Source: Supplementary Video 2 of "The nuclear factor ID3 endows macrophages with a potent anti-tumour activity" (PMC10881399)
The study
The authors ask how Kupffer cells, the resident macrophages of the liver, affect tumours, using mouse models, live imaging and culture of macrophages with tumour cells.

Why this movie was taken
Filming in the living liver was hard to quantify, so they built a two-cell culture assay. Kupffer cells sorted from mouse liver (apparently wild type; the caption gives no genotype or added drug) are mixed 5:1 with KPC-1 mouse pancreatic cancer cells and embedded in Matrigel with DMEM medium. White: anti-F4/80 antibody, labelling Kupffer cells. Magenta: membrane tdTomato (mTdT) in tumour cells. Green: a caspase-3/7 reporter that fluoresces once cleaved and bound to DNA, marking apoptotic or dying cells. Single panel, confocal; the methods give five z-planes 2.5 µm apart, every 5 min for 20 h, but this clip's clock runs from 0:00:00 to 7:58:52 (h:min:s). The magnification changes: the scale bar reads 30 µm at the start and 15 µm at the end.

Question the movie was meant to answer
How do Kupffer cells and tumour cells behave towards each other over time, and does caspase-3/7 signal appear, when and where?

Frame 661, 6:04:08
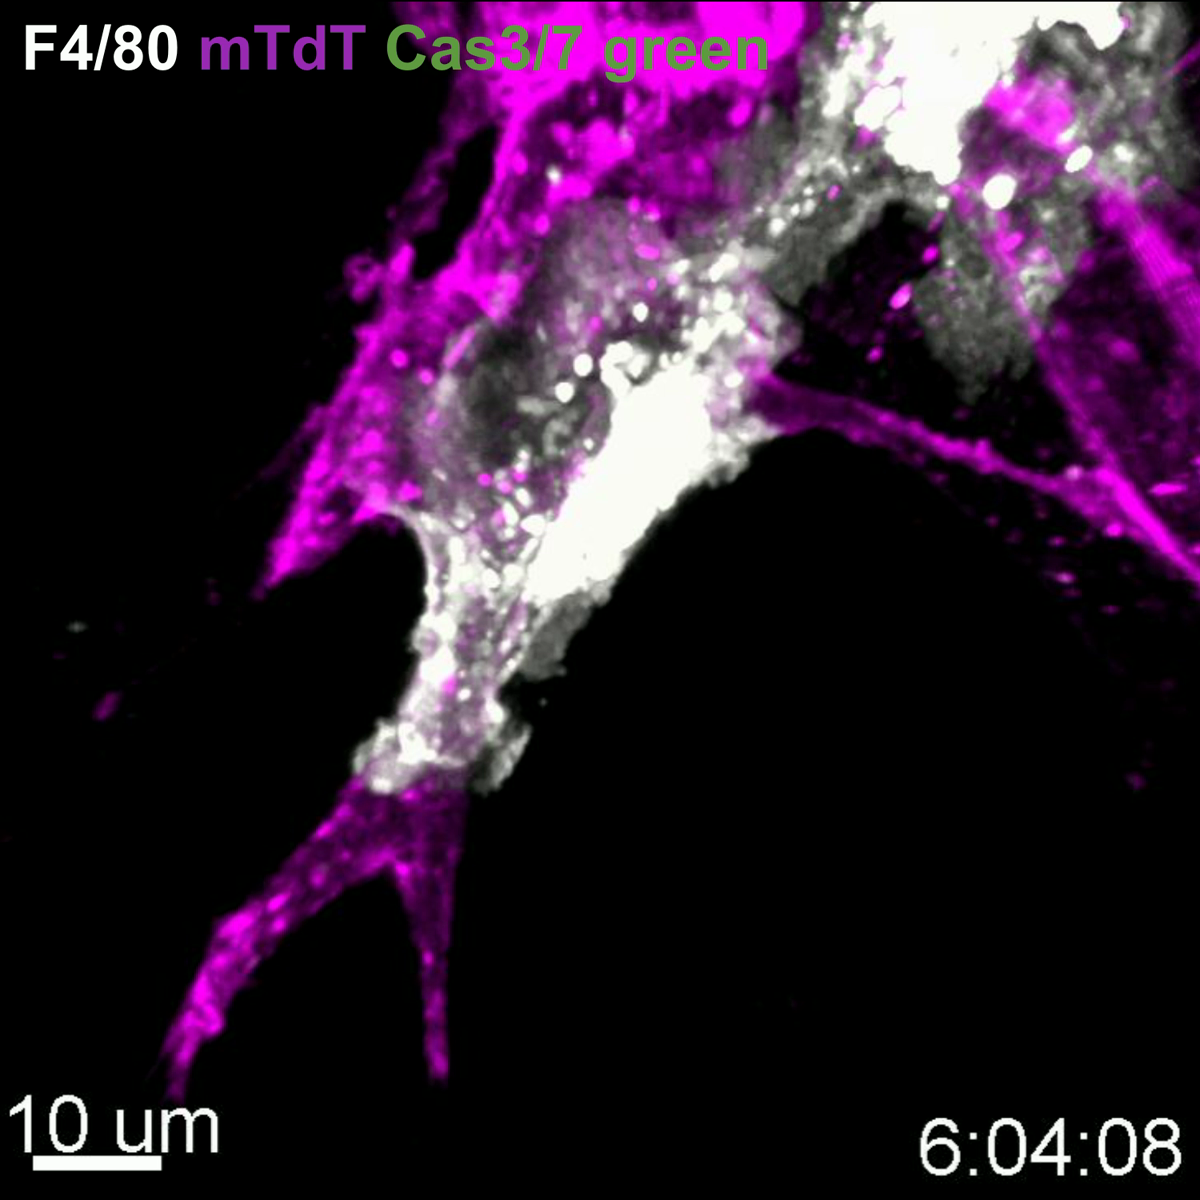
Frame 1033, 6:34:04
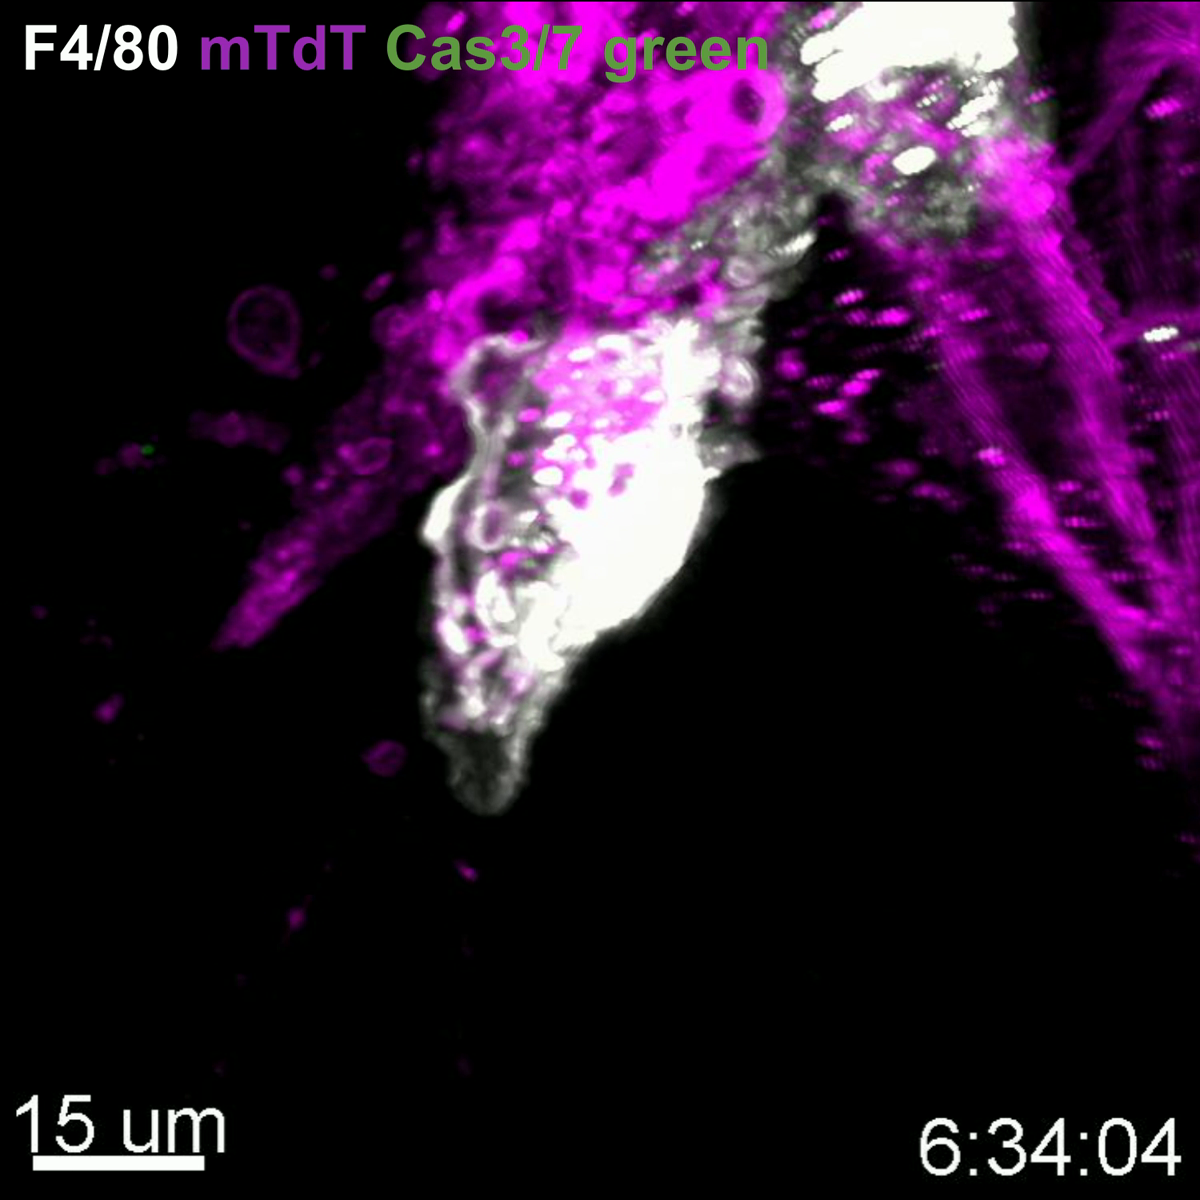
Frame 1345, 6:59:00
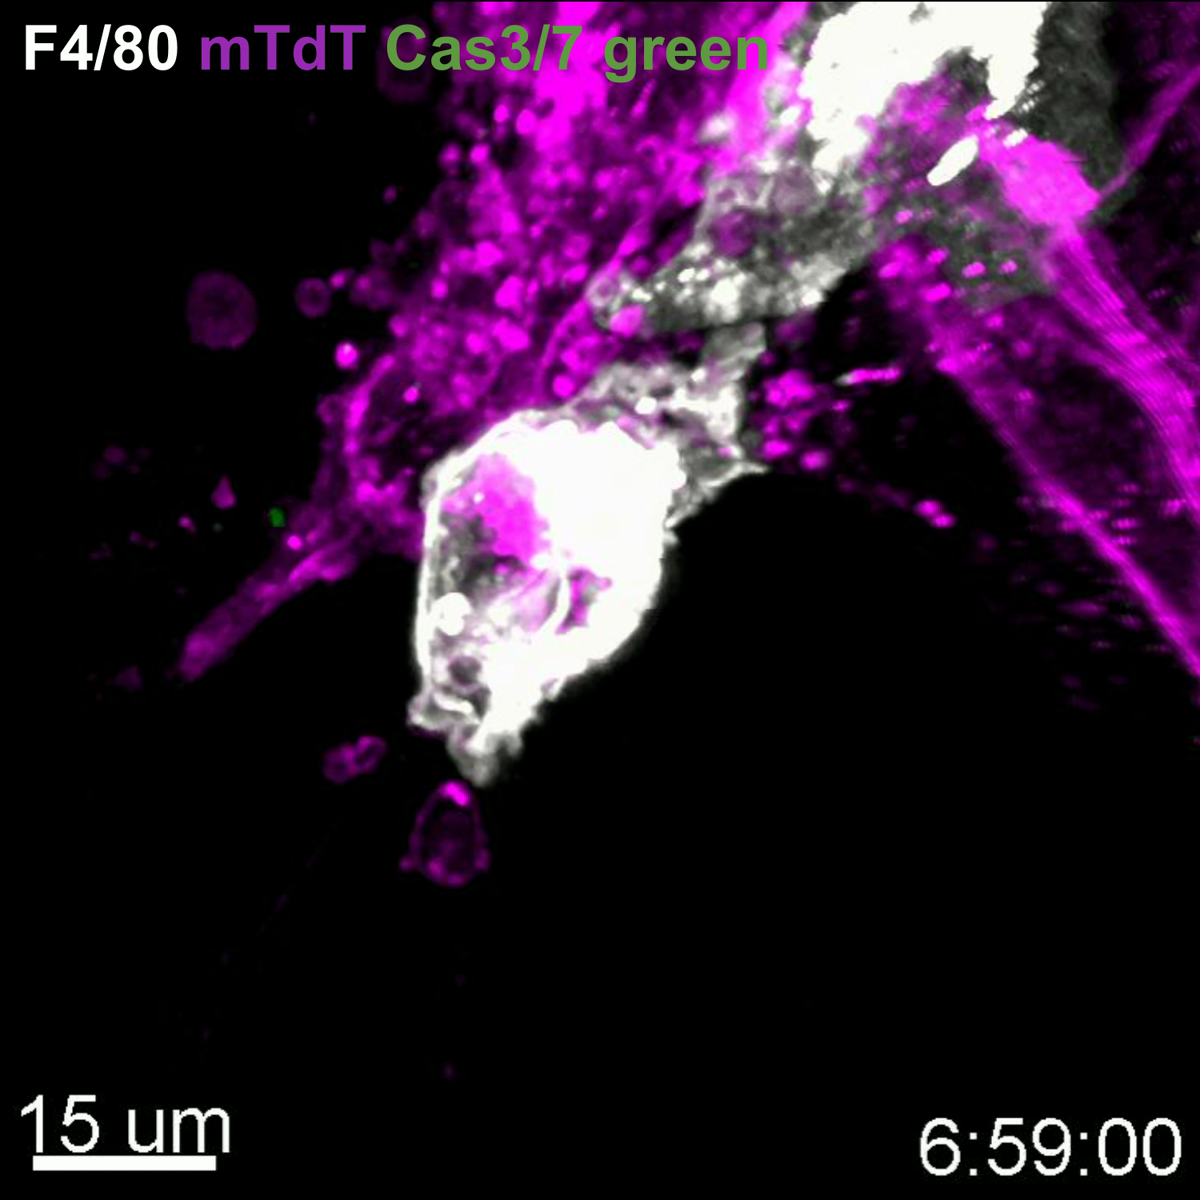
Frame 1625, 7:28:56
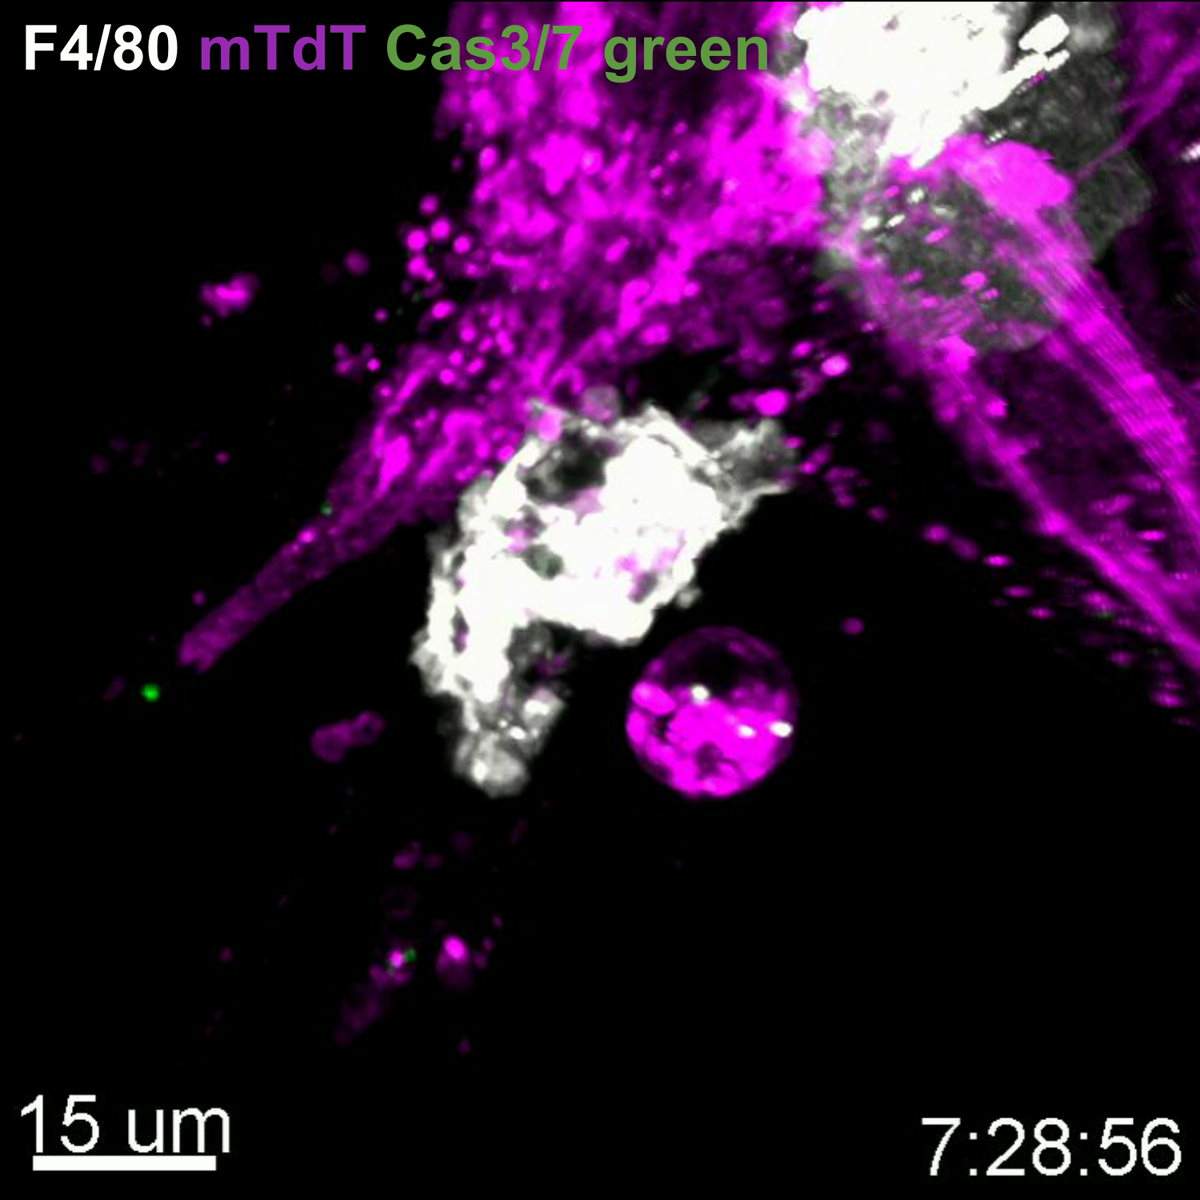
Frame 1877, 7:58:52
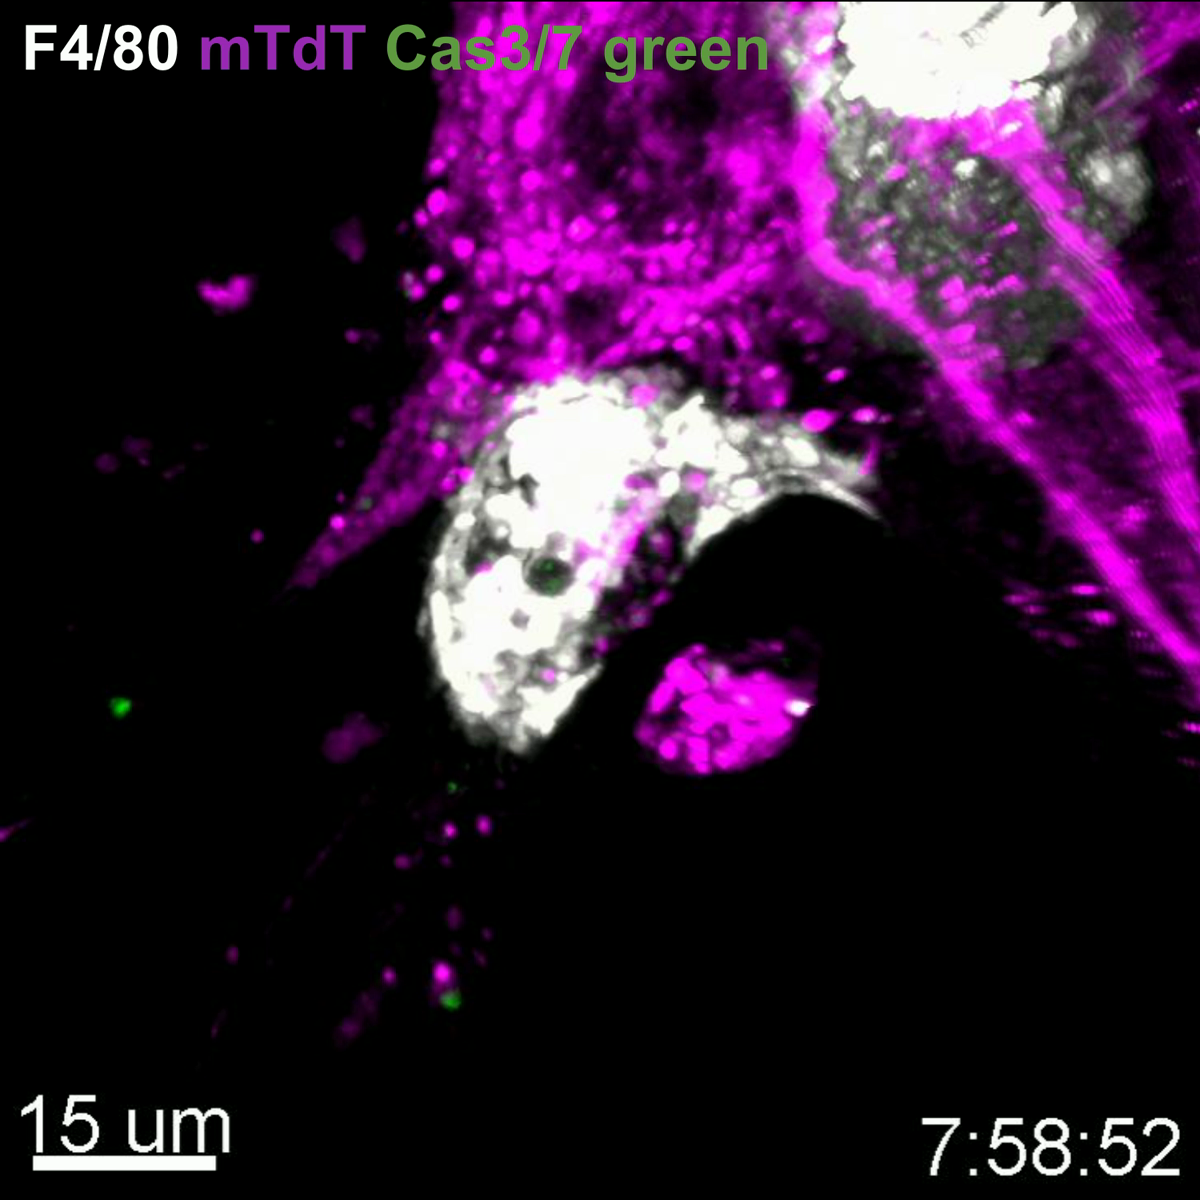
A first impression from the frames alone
A largely engulfed tumour cell is split, and a large part of it leaves the Kupffer cell through a neck. Seen: at 6:59:00 the tdTomato cargo is one mass inside an F4/80-positive border, with a separate membrane ring beyond the tip. At 7:04:00 a membrane-packed body hangs from the tip on a narrow beaded neck. At 7:08:59 it is free, with comparable material left inside. Known: phagocytes can expel cargo, but expulsion is mostly described for microbes. Inference: the Kupffer cell pinched a tumour cell in two, or an incompletely closed cup let a swelling cell squeeze out. Either way, apparent engulfment was not final, so counting 'engulfed' cells at one time point would overestimate clearance.

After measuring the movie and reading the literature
Liver macrophage ejects part of a swallowed tumour cell
In one filmed event, a liver macrophage that seemed to have swallowed a tumour cell let roughly a third of the visible tumour-membrane material back out through a narrow neck within five minutes, which the authors already state in their video caption.

What cannot be tested comes first. The movie is a projection, with no actin, fusion or pH marker, so whether the cargo was ever sealed inside, and what drove it out, stays open. There is one event in one movie, and I found no clear second case in the one other movie opened.

The Kupffer cell covers the tumour cell from about 6:04, and by 6:19 the tumour cell's long processes have gone. At 6:59 a dense tdTomato mass lies within the F4/80 outline, with only thin-walled rings beyond the tip. At 7:04 a body packed with tumour membrane hangs from the tip by a beaded neck. At 7:08:59 it is free, with a crescent of F4/80 facing the macrophage. It covers about 117 µm² and holds 28-33% of the visible tdTomato of the pair. The balance does not close, because of saturation and overlap.

Did the body come from inside? In 16 of 17 time points there is exactly one bright green and tdTomato punctum; it dims at 6:54. It is outside the F4/80 outline until 6:24, within it from 6:29 to 6:59, and in the hanging body at 7:04, about 26 µm away. A landmark does not move. This supports passage through the Kupffer cell's outline in two dimensions. It also counts against a finished uptake: the punctum enters after 6:19, when the caption calls engulfment apparently complete. Weaker green spots do appear anew elsewhere, so the tracer is good but not perfect.

The late entry, and rings outside the tip from 6:39, favour a cup that never fully closed (inference). Squeezing and sudden release is known for soft antibody-coated beads (PMC8585483). Emptying of a sealed phagosome, as with fungi, is not excluded. The strand also blebs heavily from about 6:14, so the tumour cell may already have been failing.

The authors saw this. The legend says debris is extruded at 6:39:03 and 7:04:00, Fig. 2g prints the hanging and the green body, and the review file describes a tumour cell engulfed and 'subsequently extruded before undergoing CAS cleavage'. Figs 4, 5, 6 and Extended Data Fig. 10 plot engulfment and times only, not release.

What is left is a caution: engulfment scores need not mean retention. How often release happens cannot be learned from one chosen event, so the first reader's claim of overestimated clearance is untested. The finding is real, already published, and of low novelty.

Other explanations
1. The body lay above or below the Kupffer cell and slid out (about 12%). For: thin projected stack, saturated F4/80. Against: neck joined to the F4/80 tip, F4/80 crescent on the freed body, punctum within the outline for 30 min. Needs z-stacks; not testable here.
2. Separate blebbing of a dying tumour cell with the Kupffer cell only draped over it (about 7% alone; may contribute). For: the strand blebs heavily from about 6:14 and the body turns caspase-green 30 min after leaving. Against: neck and tracer.
3. Drift, splice or rendering artefact (under 1%). Repeats are channel toggles at one clock time and a landmark does not move.
4. Emptying of a sealed phagosome: not excluded, untested.
5. Active cutting in two by the Kupffer cell: untested.

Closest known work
PMC10881399 (opened): the source; the same event, stated as extrusion of debris. Left as new: only the one-third estimate and the tracer.
PMC8585483 (opened), nearest in mechanism: macrophages squeeze soft antibody-coated beads to dumbbells, then release them ('popping', about 24%) or try partial eating (about 14%). Differs: beads, no tumour cell, cannot be cut.
PMC3430864 (opened): non-lytic expulsion of Candida (<1%); a microbe, not a tumour cell.
PMC2920849 (opened): Cryptococcus expelled by phagosome fusion with the plasma membrane, never for heat-killed yeast or beads.
PMC12716991 (opened): target tension sets nibbling versus whole uptake; no release found in the passages read.
PMC10582093 (opened): incomplete digestion of engulfed cancer cells; no expulsion found in the passages read.
PMC5617392 (opened): live lymphoblasts engulfed, then die; no release found in the passages read.

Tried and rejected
Mass balance from summed tdTomato: does not close (loss 1.46 M, body 2.78 M). F4/80 dots on the body as proof of phagosome membrane: not used, since an F4/80 dot already lies beside the punctum over the strand before uptake. Repeats in Video 1: no clear body. Tracer check for rival puncta: one bright candidate in 16 of 17 time points, dim at 6:54. Overestimated engulfment rates: cannot be tested from one selected event, and no figure opened plots release.

